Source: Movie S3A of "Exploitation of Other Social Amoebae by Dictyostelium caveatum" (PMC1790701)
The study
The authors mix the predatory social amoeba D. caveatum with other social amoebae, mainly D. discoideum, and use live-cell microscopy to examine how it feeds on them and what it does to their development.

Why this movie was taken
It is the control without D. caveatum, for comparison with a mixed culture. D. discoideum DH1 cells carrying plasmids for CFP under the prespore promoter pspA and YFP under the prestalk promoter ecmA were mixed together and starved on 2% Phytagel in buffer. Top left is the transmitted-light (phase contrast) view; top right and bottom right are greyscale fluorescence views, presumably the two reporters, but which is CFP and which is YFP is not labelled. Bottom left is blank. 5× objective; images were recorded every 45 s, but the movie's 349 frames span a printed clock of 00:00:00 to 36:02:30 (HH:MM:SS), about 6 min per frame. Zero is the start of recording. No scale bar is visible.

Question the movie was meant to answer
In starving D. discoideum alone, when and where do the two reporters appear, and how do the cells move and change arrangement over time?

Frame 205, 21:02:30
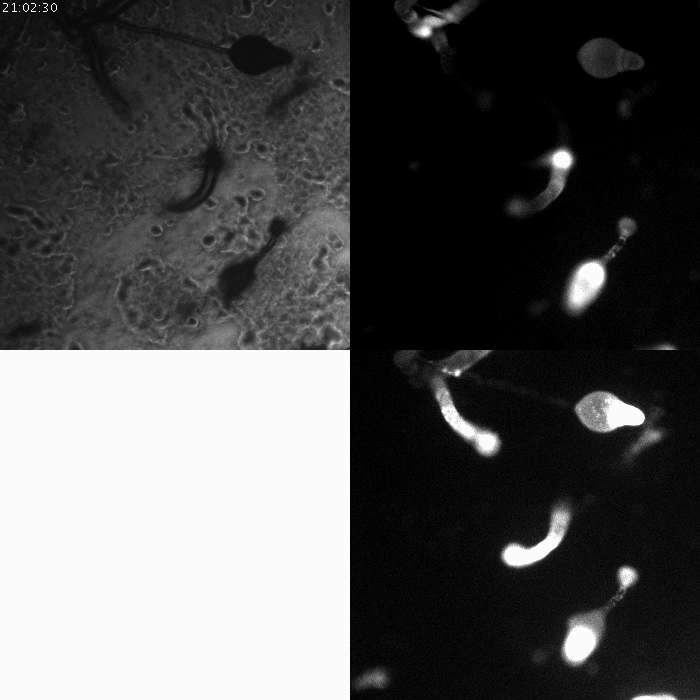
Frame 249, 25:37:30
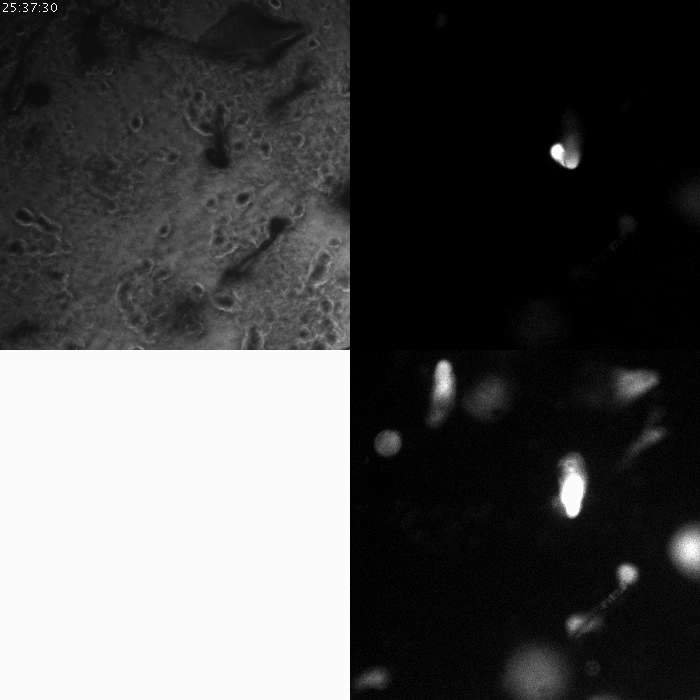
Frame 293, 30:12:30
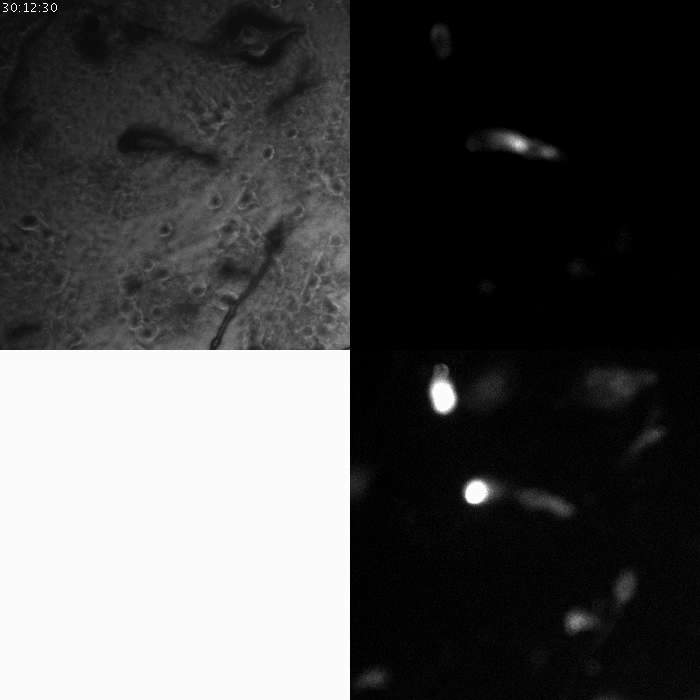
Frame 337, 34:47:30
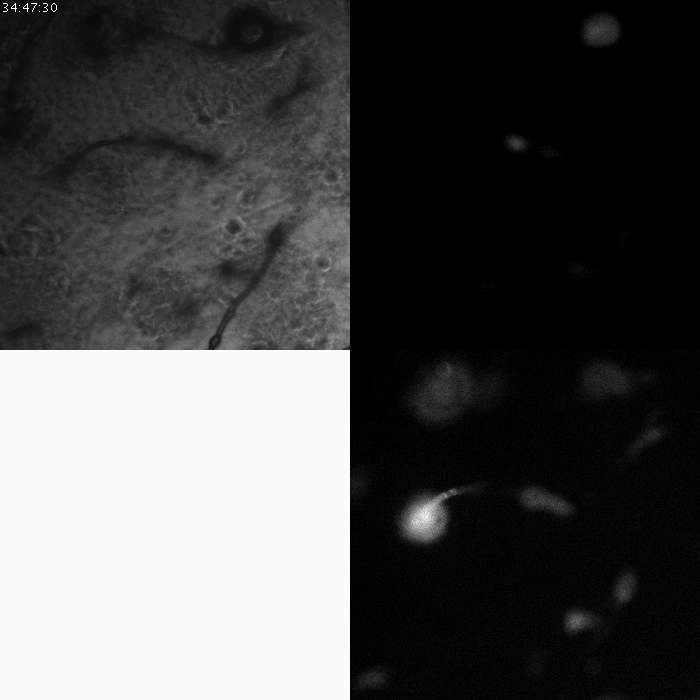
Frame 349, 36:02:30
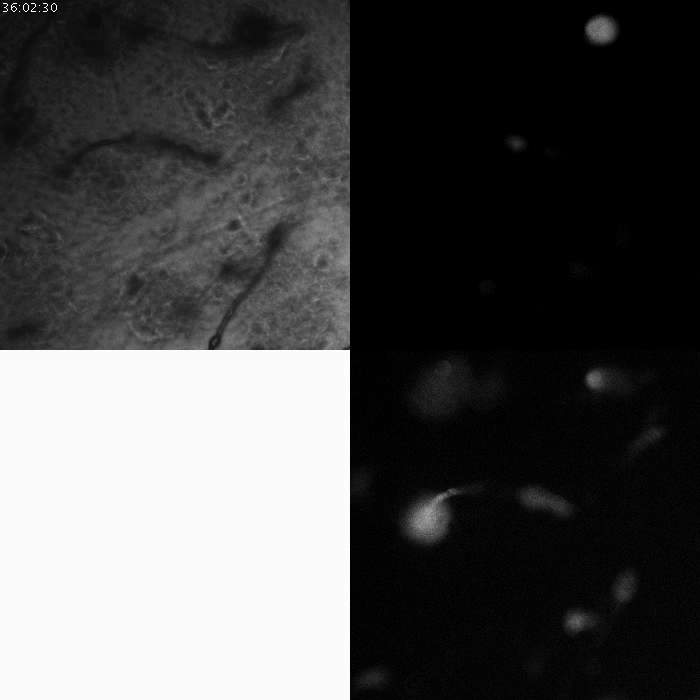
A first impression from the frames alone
A new aggregate with a prestalk focus arises in the wreck of a fallen fruiting head more than a day into starvation. A ring-like body without detectable pspA becomes visible in transmitted light, then gains pspA signal from about 31 h. It brightens and sharpens by 36:02, when an ecmA focus also appears on it, while pspA signal in the culminants falls. Established: disaggregated or unfinished cells can restart development. Inference: cells that had not become spores regroup and run the programme again after the head burst; immigrant loners and a focus change remain possible. A second round in a collapsed head would show that a failed fruiting body is not the end for its cells.

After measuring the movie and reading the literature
Collapsed fruiting head rebuilds a new mound
In the one slime-mould fruiting head seen to fall and flatten on the gel, material in the wreck drew together about eight hours later into a new mound, which switched the spore-lineage marker back on and began to concentrate the stalk-lineage marker at one spot.

This is one event: one head collapses in the movie and one mound forms in it. No cells could be tracked, and the recording ends before a finger, so completed redevelopment and any change of cell fate are untested.

A stalked head, still carrying a papilla, touches the gel and flattens between 21:15 and 21:21. The prespore reporter, pspA, drops fivefold in that frame and is gone from the display by about 23:40; the prestalk reporter, ecmA, persists as a cone at the former papilla. For about seven hours little changes.

From about 28:30 the film draws inward and by 29:16 a ring-like body is plain. ecmA signal leaves the papilla cone as an ordered front, reaching successive positions to the left between frames 278 and 296. Against stationary debris, the right half's excess loss (21.7k) nearly matches the left half's excess gain (18.8k), as expected if labelled material moved. This rests on one usable control: two others were contaminated, and the same balance strays by up to 20% at other intervals. A separate left blob by frame 288 leaves room for some new expression in place.

pspA reappears at about 30:40 and rises above the intact head's level. The neighbouring culminant loses pspA over the same interval, and total ecmA in the wreck does not rise, so focus, gain and bleed-through do not explain it. In the last eight frames the mound contracts and an ecmA focus sharpens, its smoothed peak rising from 34 to 94. Total ecmA is flat, so this is concentration, perhaps a new tip, perhaps partly the mound seen end-on.

The observation holds. That wreck material restarts development is likely; that tip cells take part is supported; that cells which had not become spores do so is untested. Unfinished prespore cells, germinated spores or loners may supply pspA. Textured objects beside the wreck fell from 30 to 14 while a far band did not fall, which fits some loners joining, although most of the fall came before the mound and image sharpness also declined.

The paper does not mention the event in the passages read, and Figs 2 and 3 show earlier stages. Dissociated slug cells are known to reaggregate without food within hours. What is left as new is a spontaneous restart inside a fallen head, seen once; S2A and S3B showed no flattened head in the frames viewed.

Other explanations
1. Focus drift (0.03). Tested: pspA goes from 0 to above its former level while co-located total ecmA does not rise, and background sharpness falls from 0.0227 to 0.0114 rather than improving. A focus stack is not available.
2. Bleed-through or gain change (0.02). Tested: channels move independently; neighbour's pspA falls as the mound's rises.
3. Immigrant loners as main source (0.12). Partly tested: no entering stream in motion maps, but the near-wreck object count halves and individuals were not tracked.
4. Germinated spores or unfinished prespore cells as main source of the pspA signal (0.3 to 0.4 as contributors). Not tested; the pspA-negative film contracts into the mound and the 8 h delay allows it. This is compatible with a restart from wreck cells.
5. pspA retained throughout (low): zero on the display for about 7 h, though the display clips low values.
6. Late ecmA focus is the contracting mound seen end-on, not a tip (0.25): total ecmA is flat and only 8 frames cover it.

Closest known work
Nearest opened: PMC10985001: dissociated slug-stage cells replated without nutrients rapidly reaggregate and recapitulate their stage within a few hours; pspA and ecmAO reporters. Same: starved, developed cells rebuild an aggregate without food. Left as new: a spontaneous restart inside a fallen fruiting head, about a day into starvation, with loss and return of pspA and tip-derived ecmA signal entering the mound (n = 1).
PMC7190356 (opened): disaggregated tipped-mound cells dedifferentiate with nutrients, before terminal differentiation; strongly impaired in buffer. Differs: disaggregation and refeeding.
PMC3253789 (not opened, abstract only): DIF-1/DimB represses pspA; background only.
Regeneration of isolated prestalk tips is classical established knowledge, not read here.

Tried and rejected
Focus drift, gain change and bleed-through. Optical flow gave a weak inward bias at nearly all radii, including outside the wreck, so it is not used as proof of convergence. Two of three decay controls failed through contamination. Other late heads at the left fade or expand in ecmA without a flattened film and were not counted. Ten searches found no paper on re-development in a fallen head.

